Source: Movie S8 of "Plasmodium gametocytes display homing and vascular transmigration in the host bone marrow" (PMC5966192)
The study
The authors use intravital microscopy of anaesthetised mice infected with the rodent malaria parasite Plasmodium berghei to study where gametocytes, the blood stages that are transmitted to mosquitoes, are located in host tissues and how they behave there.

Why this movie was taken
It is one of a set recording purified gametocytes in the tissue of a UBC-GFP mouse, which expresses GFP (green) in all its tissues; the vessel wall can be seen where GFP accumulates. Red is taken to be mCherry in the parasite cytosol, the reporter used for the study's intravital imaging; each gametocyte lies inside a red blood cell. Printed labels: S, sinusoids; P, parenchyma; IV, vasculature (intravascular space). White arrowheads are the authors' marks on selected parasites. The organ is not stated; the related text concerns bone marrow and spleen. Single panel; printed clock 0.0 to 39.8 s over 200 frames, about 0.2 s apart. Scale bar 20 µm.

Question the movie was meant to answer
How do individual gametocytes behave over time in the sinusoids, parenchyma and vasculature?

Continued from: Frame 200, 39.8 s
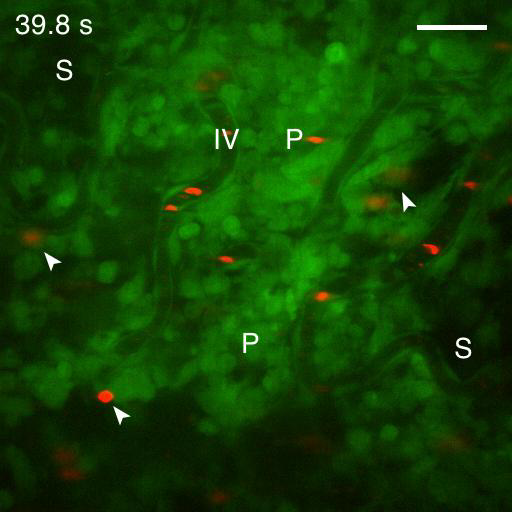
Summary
Blood carries gametocytes quickly through branching vessels, while a smaller population is held in place. mCherry marks each parasite's cytosol, and GFP outlines vessel linings and parenchymal cells. From 0 to 39.8 s, parasites in the labelled vessel and the right-hand channel were replaced from frame to frame, in bursts separated by near-empty intervals (at 27.0 s, for example). Whole groups can be matched across 0.2 s. In the winding vessel labelled IV they advance about 85 µm from its lower end to its upper bends (5.8-6.0, 27.2-27.4, 39.4-39.6 s), some 400 µm/s or faster. Groups run up the limb, around the bend and out along the right-hand channel at some 250 to 300 µm/s (12.4-12.6, 24.4-24.6 s). This is carriage by blood, far too fast for crawling. In mouse skull marrow, reported red-cell speeds are 0.1-0.3 mm/s in sinusoids and above 1 mm/s in small arterioles [PMC7156750]. A GFP-positive host cell passed the left held parasite at only 60 to 70 µm/s (17.2-17.6 s). Apparent pauses at 5.0-5.4 and 37.8-38.4 s are mostly explained by successive parasites.

All three marked parasites, one unmarked neighbour and several others in the lower dark region kept their places. Some faded at 11.0, 21.6 and 36.4 s, but reappeared in place when the tissue refocused, so fading was not release. Only the sharply focused marked parasite could be followed in outline; it stayed compact, wandering by less than a micrometre. Adhesion, mechanical lodging or shelter from flow could each explain retention.

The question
The movie answers partly. Vascular gametocytes circulate in a consistent direction in each well-resolved vessel. The marked gametocytes remain stationary in the same frames, except where defocus hides two of them at 21.6 s. No held parasite visibly crawls, enters the stream or crosses a wall.

Which stationary parasites are in sinusoids and which in parenchyma is unclear. The sharp one lies at their border, the other two are blurred, and a single plane cannot place them. Forty seconds also cannot exclude slow movement or later release.

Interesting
1. A gametocyte stays beside the upstream end of a fast, perfused vessel, as seen in this plane, while others pass within about 10 µm. It may adhere to endothelium or occupy a sheltered pocket. Retention is certain over 40 s; the mechanism is a guess. Plasma dye, endothelial labelling and z-stacks would place it; blocking candidate adhesion molecules would test attachment.

2. Some vascular parasites look cap- or crescent-shaped (18.0, 31.2 s) with the convex side leading, so their host red cells may bend in narrow vessels. Confidence is low to moderate, because scanning also flattens cells moving against the scan (about 2 µm tall in the winding vessel, against 3.4 µm for the held one) and stretches those moving with it (about 9 µm at 28.2 s). Faster imaging with labelled red-cell membranes, compared with microfluidic deformability measurements, would test this.

3. Gametocytes often travel in close pairs or files, and some keep their order and spacing over 50 to 90 µm. Uneven sharing at branches, contact between infected cells or two parasites in one red cell could cause this. Grouping is clear, but its cause is not. Membrane labelling, inspection of the purified sample and comparison with co-injected uninfected red cells would distinguish these.

